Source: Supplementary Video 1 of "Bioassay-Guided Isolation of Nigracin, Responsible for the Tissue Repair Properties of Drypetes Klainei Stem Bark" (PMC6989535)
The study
The authors fractionate an extract of the stem bark of Drypetes klainei, a plant used traditionally in Cameroon on wounds and burns, and test the fractions and an isolated compound, nigracin, on cultured mouse fibroblasts, using viability, growth and scratch-wound assays.

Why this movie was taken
It is the untreated control for a time-lapse scratch assay; a companion movie shows cells given 6 µg/ml nigracin. NIH 3T3 mouse embryonic fibroblasts were grown to 90-95% confluence, the monolayer was scratched, and the cells were kept in basal medium without the compound. Imaging is transmitted light (bright field) with no fluorescent marker; grey levels only show cell outlines and the cell-free scratch. Single panel, one frame every 5 min for 24 h (about 289 distinct frames, each apparently shown twice in the file). No clock or scale bar is printed in the frames supplied.

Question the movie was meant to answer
How do untreated fibroblasts at the scratch edges behave over 24 h, and how does the cell-free area change, if at all?

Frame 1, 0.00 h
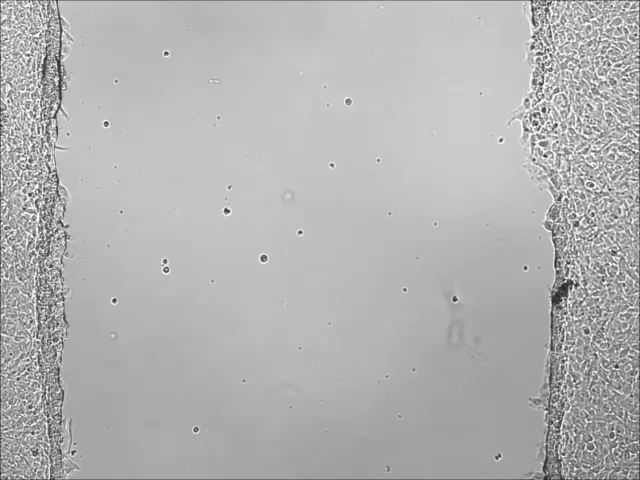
The system is a sheet of NIH 3T3 fibroblasts, mesenchymal cells that hold the dish through integrin adhesions and pull on it, and on each other, with actomyosin. Within a confluent sheet, crowding and contact inhibition restrain their movement. A scratch gives the margin cells a free side and, as known from other wound assays, damage signals and loss of contact prompt Rac-driven lamellipodia toward the open space, with polarity and migration following over hours. Fibroblasts adhere to one another only loosely, so they often advance as streams or individuals rather than as a tight epithelial front. The basal medium probably supplies little growth-factor drive, so this control asks how far the cells' own response goes without nigracin.

At this point the cells are freshly wounded and have not colonised the gap. Behind both margins they remain densely packed, while along most of each cut they form a thick, dark band, probably where the scraper peeled the sheet and folded or heaped it back. Such a rim may have to re-attach and spread before it can advance. Only short spikes and thin flaps extend beyond it; these could be torn remnants or retraction fibres as easily as early protrusions. The small round bodies in the gap are probably debris and a few detached cells, with no spread fibroblasts among them.

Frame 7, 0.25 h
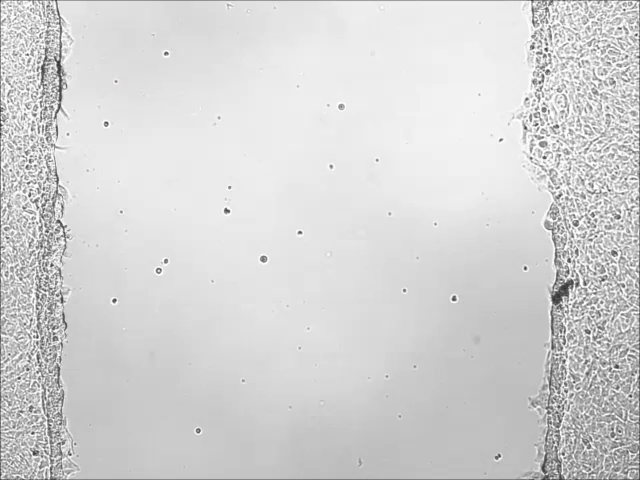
The margin cells have not begun to advance in these first 15 minutes. Both cut edges hold their position and the folded rims stay in place, so the sheet shows neither a clear recoil nor a forward movement. In other wounded cultures, calcium and kinase signals and the first ruffles can start within minutes, but net migration takes longer because cells must build new adhesions and turn their traction toward the gap. Any such signalling would be invisible here without a reporter. The thin flaps along the edges alter only slightly in outline, including near the lower end of both margins, which is too little to tell early ruffling from loose remnants settling.

Behind the right rim, low in the sheet, a rounded cell present at the start becomes an adjoining pair by 0.25 h. That is probably a division already under way when the sheet was cut, so these confluent cells had not all stopped cycling.

In the gap, most round bodies stay put, so they have probably settled on the dish, while a few shift a short way without spreading or extending protrusions. That fits passive drift of loosely held cells or debris better than crawling.

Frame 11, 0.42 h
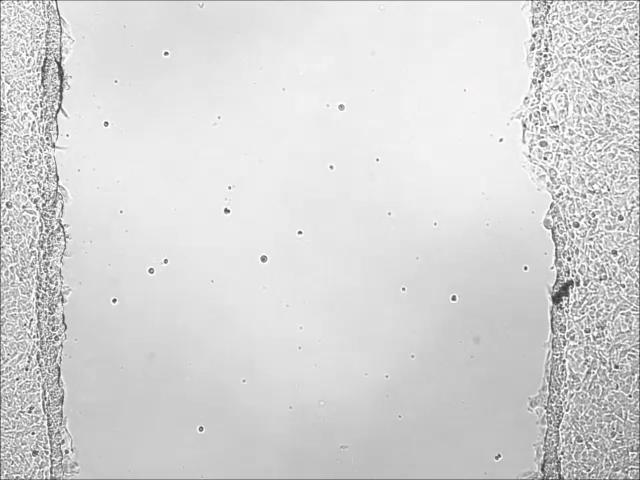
The margin cells are still in the lag before migration. Neither edge has advanced or recoiled after 25 minutes, and the folded rims remain in place. The flap at the lower end of the left margin changes outline slightly, becoming more compact, but it gains no ground. It could be a loose remnant curling or an early ruffle, and only sustained extension would separate the two. Known cues such as Rac activation may already be acting, but nothing here shows them.

Within the gap, most round bodies hold position, while one beside a neighbouring pair-mate slides steadily toward the left margin and another, lower down, shifts slightly the opposite way. Both stay round without visible protrusions, so they are probably unspread bodies nudged by local fluid movement rather than crawling fibroblasts. A blurred body also passes briefly above the focal plane, showing that loose material is still afloat. None of this counts as gap colonisation.

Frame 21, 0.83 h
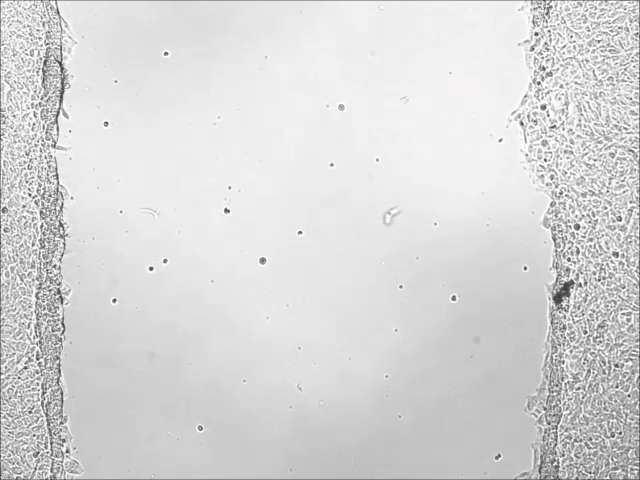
The margin cells are probably starting to protrude, although neither sheet has moved forward as a whole. At the lower end of the left margin, the flap that looked compact earlier now spreads into a broader, rounded lobe over the dish, which fits a living lamella better than a loose remnant curling. On the upper right bulge, the flap gradually draws out into a more pointed projection with a straighter edge behind it, and short new spikes appear nearer the top of that margin. In other fibroblasts, Rac- and Arp2/3-driven actin assembly pushes out such sheets, and new integrin adhesions hold them; here that remains inference, and passive settling could still explain some spikes.

Elsewhere the folded rims stay put, and the gap width is essentially unchanged. The elongated fragments now within the gap are absent from the frames just before, so they are probably floating through rather than fibroblasts that crawled in.

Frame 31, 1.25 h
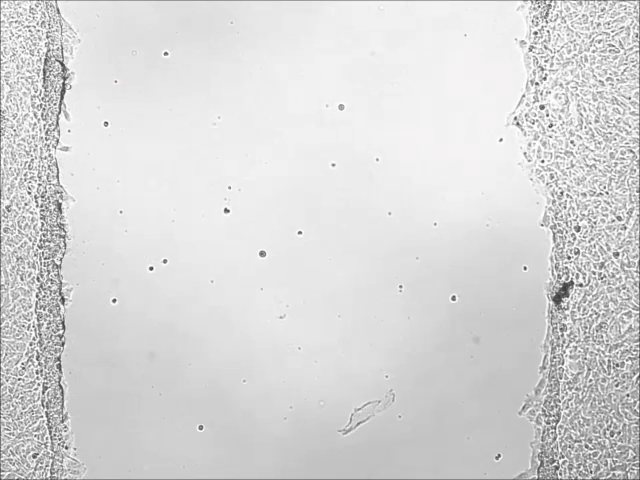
Margin cells on both sides continue to protrude locally, while the sheets behind them have not migrated measurably. At the lower end of the right margin, the ragged flap gradually reaches a little further out and becomes more pointed, and the lobe at the lower left margin spreads wider and thinner. Sustained extension over some 25 minutes supports living lamellae over settling remnants, probably driven by branched actin assembly and held by new adhesions.

The upper right bulge behaves differently: its forked tip consolidates into a single point without gaining ground, and the edge above it stays smoothly concave. That shape suggests an anchored cell under actomyosin tension, although a retraction fibre could look similar.

The two rims now differ. On the right the sharp dark outline has largely faded into grainy, less heaped cells, so that edge is probably flattening back onto the dish, while the left rim keeps its dark fold. The gap remains essentially as wide. The earlier elongated fragments have gone, and a larger thin one arrives abruptly and drifts, so floating material, not migrating fibroblasts, accounts for these shapes.

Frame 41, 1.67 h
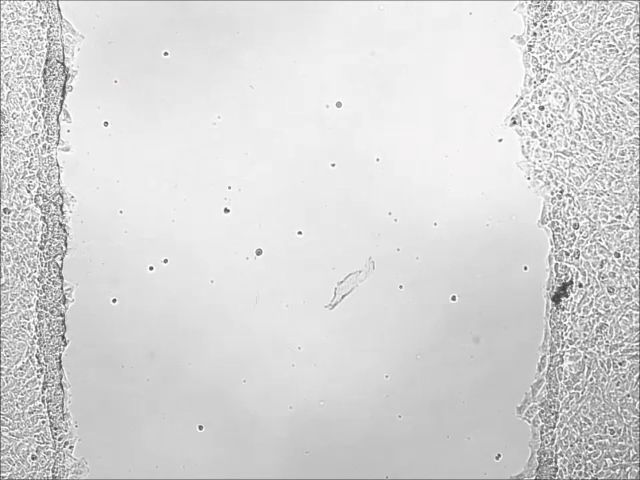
Margin cells are now protruding at more sites, so the response is spreading along the edge, although neither sheet has yet moved in as a body. Near the top of the left margin a thin flap broadens and reaches further out despite the folded rim behind it. Near the top of the right margin short pointed projections lengthen into the gap, and others appear just below the upper bulge. The ragged flap lower on the right gains only a little and looks more filled in, with smooth concave edges beside it. Pointed tips joined by such arcs fit cells anchored at discrete adhesions with contractile actin between them, which is inferred from shape alone.

The upper bulge's tip edges forward only slightly, so protrusion is probably still outpacing movement of cell bodies. Reaching out first and hauling the body later is typical of fibroblasts.

The large fragment in the gap tumbles, turns nearly edge-on and drifts, confirming it is unattached material carried by fluid.

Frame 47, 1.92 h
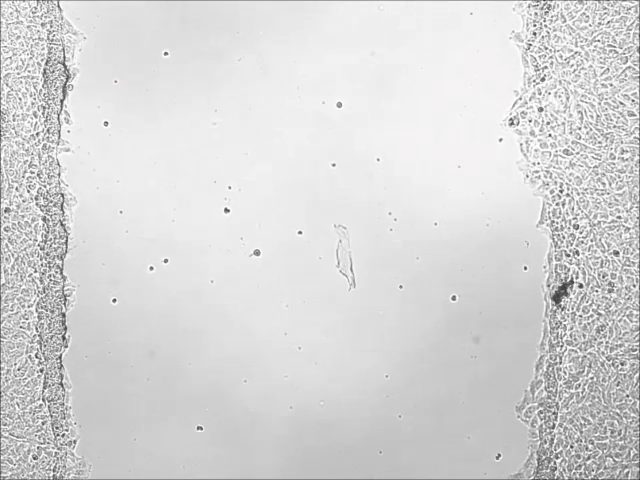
The margin cells hold the protrusions they have already made, and over these 15 minutes gain almost no new ground. The lobe at the lower end of the left margin may creep out slightly, while the upper-left flap and the pointed projections on the right keep their positions. Because these extensions persist rather than folding back, they are probably attached to the dish, with actin assembly roughly balanced by retrograde flow and contraction, though their adhesions cannot be seen.

At the upper right bulge, the tip stays put and the edge above it remains drawn straight, as expected of an anchored cell under tension. A dark body just behind the tip looks rounder and more distinct. It could be a cell body rounding or shifting in focus, or debris resting on the cell, so it is not evidence of forward translocation.

Both sheets and the folded left rim hold position, leaving the gap essentially as wide. The large fragment simply rotates through the medium, and no spread fibroblast has entered the open area.

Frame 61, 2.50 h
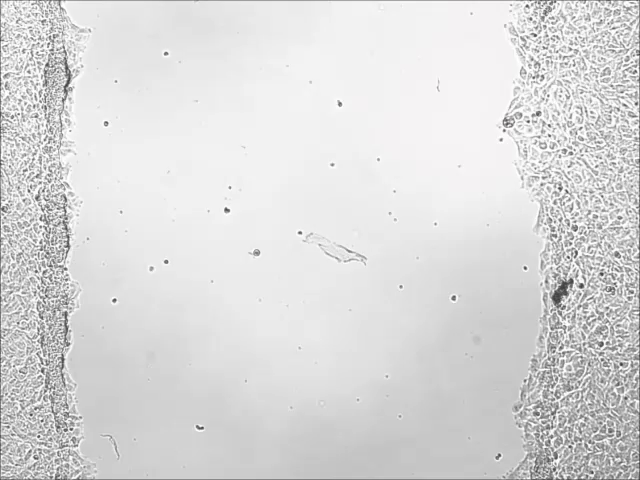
The margin cells are now beginning to move in, not just reach out: both edges creep into the gap over these 35 minutes, more clearly on the right. Around the upper right bulge the tip advances, and the rounded, grainy body behind it moves forward too. The body is therefore probably part of the leading cell or carried on it, which makes stationary debris less likely. The edges above and below the bulge follow, and lower on that side the recesses beside the ragged flap start to fill in. This fits adhesions holding well enough for actomyosin to haul cell bodies after their protrusions, while neighbours gain room to spread.

On the left, the upper flap extends further and the dark rim softens and narrows in places, probably as heaped cells re-attach and flatten. Some of the gain there may thus be spreading rather than migration.

The advance remains tiny against the gap, and no fibroblast has broken away into it. Cell division is unlikely to explain so local a change this early.

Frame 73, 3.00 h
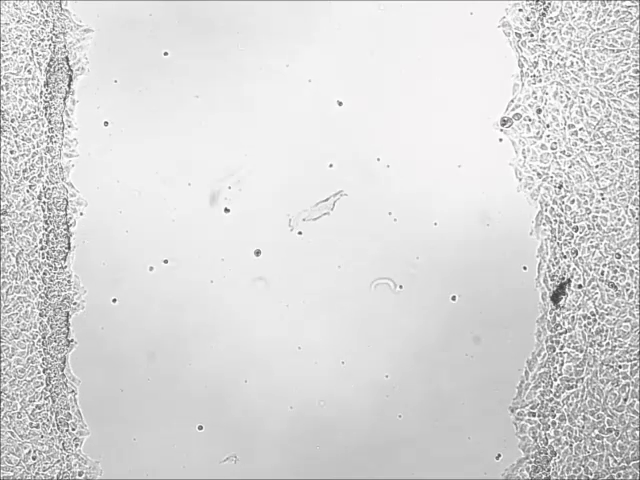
The margin cells keep advancing at the slow pace that began around 2.5 h, and the left side now takes a fuller part. Along the left cut, new pointed flaps emerge at several places between the older ones, and the lower lobe and bottom corner push further out. The dark rim behind them largely persists, so these cells are probably spreading from beneath or beside the heaped material, and it does not block protrusion.

On the right, the bulge tip and the margins above and below it gain a little ground, while settled bodies in the gap stay fixed, which rules out stage drift. The grainy round body moves with the tip but remains round, so it may be a rounded or damaged cell carried by its neighbours rather than the leader itself. The dark clump on the sheet shifts very slightly gapward, hinting that cells behind the front are being drawn along.

Both fronts remain continuous, and the gap has narrowed only marginally.

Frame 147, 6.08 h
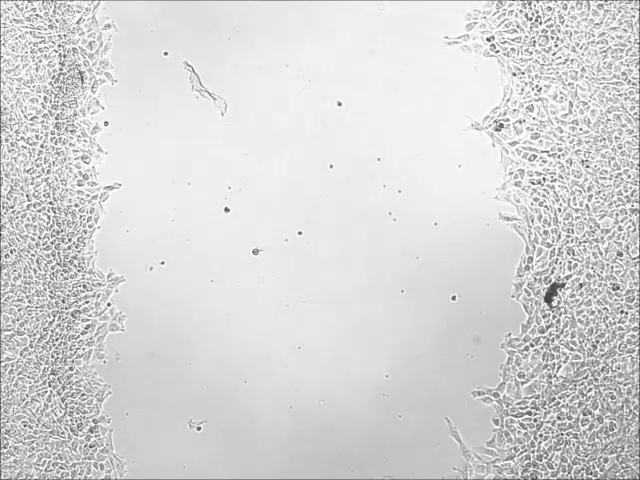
The margin cells have moved from local protrusion to clear two-sided migration, and the gap has narrowed by roughly an eighth since 3 h. The left front now touches a body that had stayed fixed ahead of it, so this is true advance.

The folded left rim has progressively dissolved into individually outlined cells, leaving only a faint dark patch near the top. Its heaped cells have probably re-attached and flattened, so spreading likely contributes to the gain there alongside crawling.

On the right, the front breaks into streams after about 5 h. Elongated cells reach out near the top, and a slender spindle extends from the lower corner, still joined at its base. Such shapes fit loosely coupled fibroblasts polarised by Rac at the front and contractility behind. At the bulge, the tip has outrun the rounded body, supporting a passenger rather than a leader.

Division is now visible near this front. Just below the bulge, two rounded cells give way to pairs between about 5.0 and 5.3 h, and behind the upper stream a cell that rounds up at about 5.6 h is paired by 5.9 h. Some cells close to the free edge are therefore probably cycling, although such few divisions cannot account for the advance along both margins.

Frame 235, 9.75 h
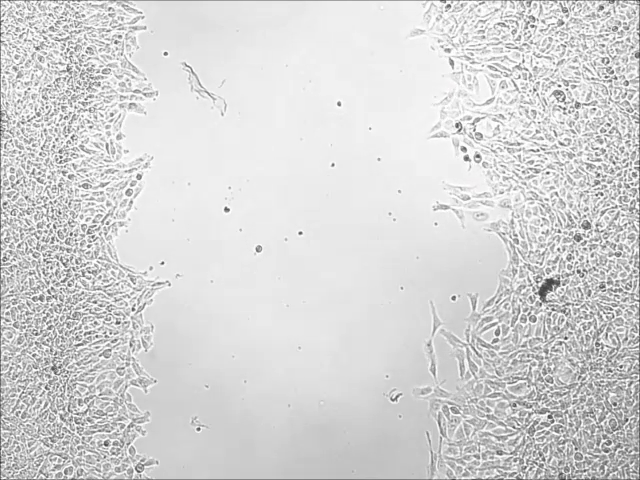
The untreated fibroblasts are now invading faster and as streams, narrowing the gap by roughly a further fifth since 6.08 h. On the right, spindle cells pull out ahead of the sheet and leave cell-free holes behind them. Low on that side they form a chain with only slender links to the front, as expected of weakly adherent mesenchymal cells. Between the streams, one concave bay barely advances; its edge cells lie along the curve, probably under tension and without an outward-pulling leader.

The left front stays more compact, but cells several rows back have elongated toward the gap, so polarity has probably spread inward as leaders relieve crowding and pull on followers.

Division continues near the front. Near the upper right edge, a cell rounds up at about 8.7 h, two adjacent round cells replace it, and they then flatten. Just below the bulge, another rounded cell is replaced by a pair by 9.75 h. Closure in this control is therefore probably not purely migration, although the stretched streams show crawling dominates.

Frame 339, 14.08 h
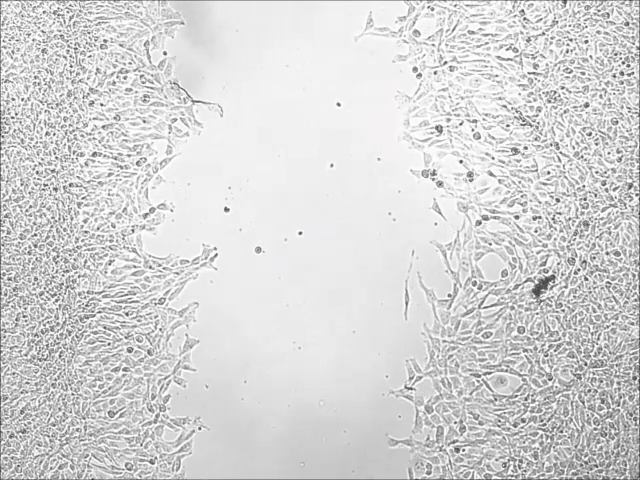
The untreated fibroblasts keep closing the wound by streaming in from both sides, and the gap has narrowed by roughly a quarter since 9.75 h. The right-hand bay, stalled earlier, is now largely filled; neighbouring streams have probably bridged it, leaving a round cell-free hole ringed by curved cells. At least two spindle cells now sit apart from the right front, so some fibroblasts have broken loose.

On the left, cells many rows back lie elongated toward the gap, so polarisation has spread deeper. The front has reached the settled debris fiber, which abruptly reorients by 14.08 h, probably tugged by the cells.

Behind the bulge, a large round cell present at 12.62 h becomes a pair by 12.83 h, strengthening the case for division. Just below it, flat cells give way to clusters of small dark bodies and a hole opens by about 13.25 h. That looks like blebbing and death, perhaps from poor survival support in basal medium, though clustered mitoses or debris remain possible.

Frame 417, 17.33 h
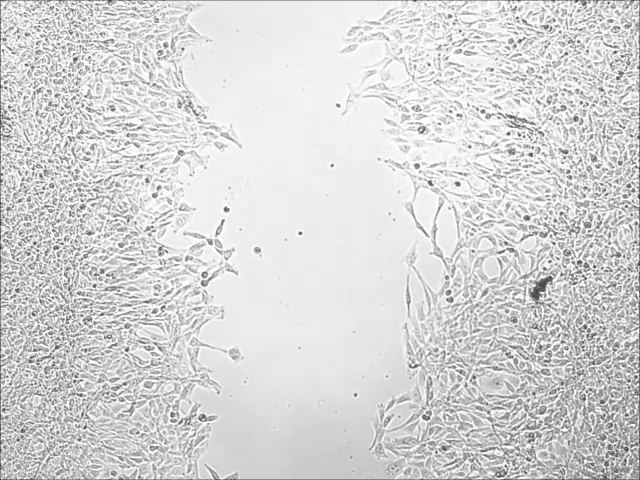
The untreated fibroblasts continue to close the wound from both sides, narrowing the gap by roughly another fifth, a little slower than in the previous interval. Near the top of the right front, leaders now reach a settled body that has stayed fixed in the gap.

On the left, a large concave bay narrows as its edges and floor advance. A leader lower down stretches out on a thinning rear and by about 16.75 h breaks clear of the sheet. A front cell behind it then sends out a thin process that reaches it by about 17.2 h, so the link is remade by a follower. This fits fibroblasts that part easily but readily re-form contacts. Where the debris fibre met the upper left front, it becomes crumpled against the cells, supporting the idea that they pull on it.

Division also occurs at the front itself: beside this bay, a round cell becomes a pair by about 16.3 h, and another at the stream tip pairs by about 16.8 h, then spreads by 17.33 h.

On the right, the spindle cell lying apart hardly moves outward and touches neighbours again from about 15.6 h, so its separation was long but not an advance. Slender struts there enclose cell-free holes.

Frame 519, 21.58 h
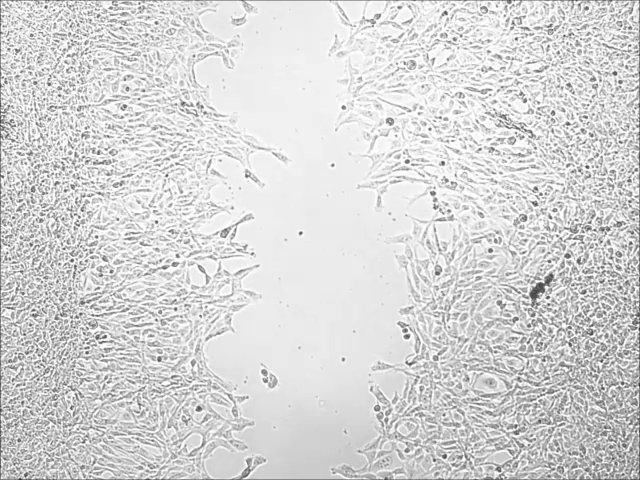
The untreated fibroblasts keep closing the wound by streaming, and the gap has narrowed by roughly another quarter, though no cells bridge it yet. A long upper left stream and the upper right front now come closest, while the middle of the right margin gains little outward. There, cells instead fill most of the strut-bounded holes seen at 17.33 h, so bodies and neighbours are catching up with earlier leaders.

Two cells break away on the left. At the bay, a spindle separates by 17.5 h, reaches a long-settled round body and by about 18.1 h has shortened and curled around it. It stays rounded in the gap until a sheet leader touches it at about 19.8 h, then becomes embedded beside that stream. It may be engulfing the body, since fibroblasts are known to clear dead cells (PMC5712531), but simple sticking would look alike.

Lower down, a follower moves out behind the former leader as a spindle by about 18.8 h. Its tether to the sheet is lost between 20.58 and 20.67 h, it rounds by about 20.9 h and it is a pair by 21.5 h. Cells entering mitosis dismantle adhesions before rounding (PMC9106588), so mitosis could have released the tether, though snapping under tension came before full rounding and may be the cause.

Nearby, another round cell pairs by 21.17 h.

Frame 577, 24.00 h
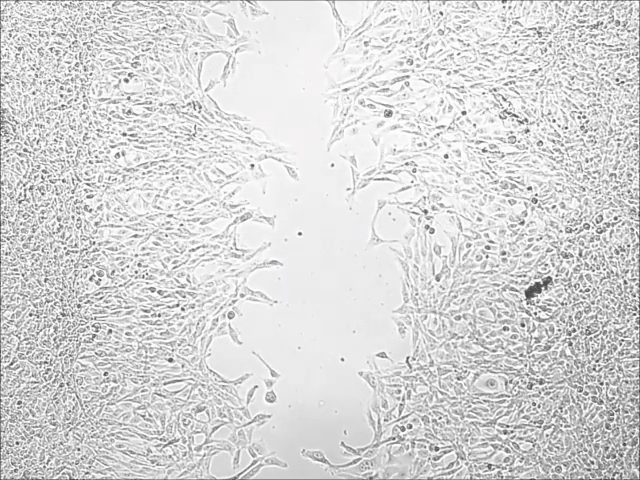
The untreated fibroblasts keep invading to the end, narrowing the gap by roughly another fifth. A fifth to a quarter of the original gap remains, with no bridge, though opposing leaders almost meet at the lower end.

Escape from the front is again brief. On the right, a leader lies detached as a spindle by 22.33 h, then elongates and touches the leader below by about 23.25 h, the two arching around a cell-free hole. The escaped group on the left has barely travelled, but it now numbers three: the round pair resolves into one cell with a long thin tail toward the sheet and one small spreading cell, beside the original leader, which itself draws in and rounds by 24.00 h. This confirms the earlier division as far as shape can, while the front catches up. These cells probably adhere weakly but readily re-form contacts.

Division is now conspicuous. Behind the upper right front, several neighbours round up by 22.75 h, pair, and elongate by about 23.4 h, while a cell at the front pairs by about 22.8 h and re-spreads. Division therefore probably eases crowding losses as streams stretch, so closure here reports migration plus proliferation.

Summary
NIH 3T3 fibroblasts respond to a free edge by extending protrusions, probably Rac-driven lamellipodia, anchoring them, then pulling their bodies forward. Here the cut margins showed almost no change for about 0.4 h, protruded locally from about 0.8 h, and crept in on both sides by 2.5 h, when the gap had narrowed by only about a twentieth. The dark right rim had largely faded by about 1.3 h and the heaped left rim dissolved into individually outlined cells between 3 and 6 h, so re-attachment and spreading probably added to early gain. From about 5 h the right front broke into streams of elongated cells, and by 14 h cells many rows back on the left also pointed into the gap. Streams left bays and holes that neighbours later filled, and the few cells that separated, one for about 5 h, barely travelled and tended to regain contacts. One rounded cell behind the right rim became a pair within the first 0.25 h. Pairs appeared near the right front from about 5 h and became conspicuous after 22 h, so division probably supplied cells to the thinning sheet. About half the gap remained at 14 h and a fifth to a quarter at 24 h, still unbridged.

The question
Untreated fibroblasts migrate actively from both edges as loosely joined streams, and the cell-free area shrinks substantially without closing. For this field the answer is clear: the 0, 2.50, 14.08 and 24.00 h frames show a short lag, a small early gain, about half the gap left, then a fifth to a quarter, with leaders almost meeting at the lower end. The movie only partly answers why. It cannot separate migration from spreading and division, and the molecular steps are unlabelled. With no scale bar and one field, it gives no absolute speed or variability. Nigracin's effect must be judged against this considerable baseline. The companion scratch begins about a sixth narrower, and if the magnification is the same its edges have covered a similar distance by 17 h, so its bridging by 24 h cannot be credited to nigracin from the fraction closed alone.

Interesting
First, cells divide in basal medium, some at the front, and one follower lost its tether to the sheet at about 20.6 h, rounded by 20.9 h and was a pair by 21.5 h. Division may replenish streams, and loss of adhesions at mitotic entry may release cells, although the tether went before rounding was complete. I am fairly sure of division, unsure of release. Test with a cell-cycle reporter and a proliferation block.

Second, the dark clump beside the original right edge moves gapward by only about a twentieth of the starting gap width, nearly all of it between 2 and 15 h, while the right front advances about seven times as far. Bodies settled in the gap stay fixed meanwhile, so the clump was not simply stuck to the dish. Cells behind the front may be dragged early, with later advance coming from stretching, overtaking and division. I am fairly sure of the motion, unsure that the clump follows the cells beneath it. Track labelled nuclei and measure traction.

Third, a very large, flat cell with a distinct centre stands out in the lower right sheet from about 10 h to 24.00 h. It could be polyploid or senescent, or one cell spread in a hole. I am unsure. Test with DNA content and senescence staining.

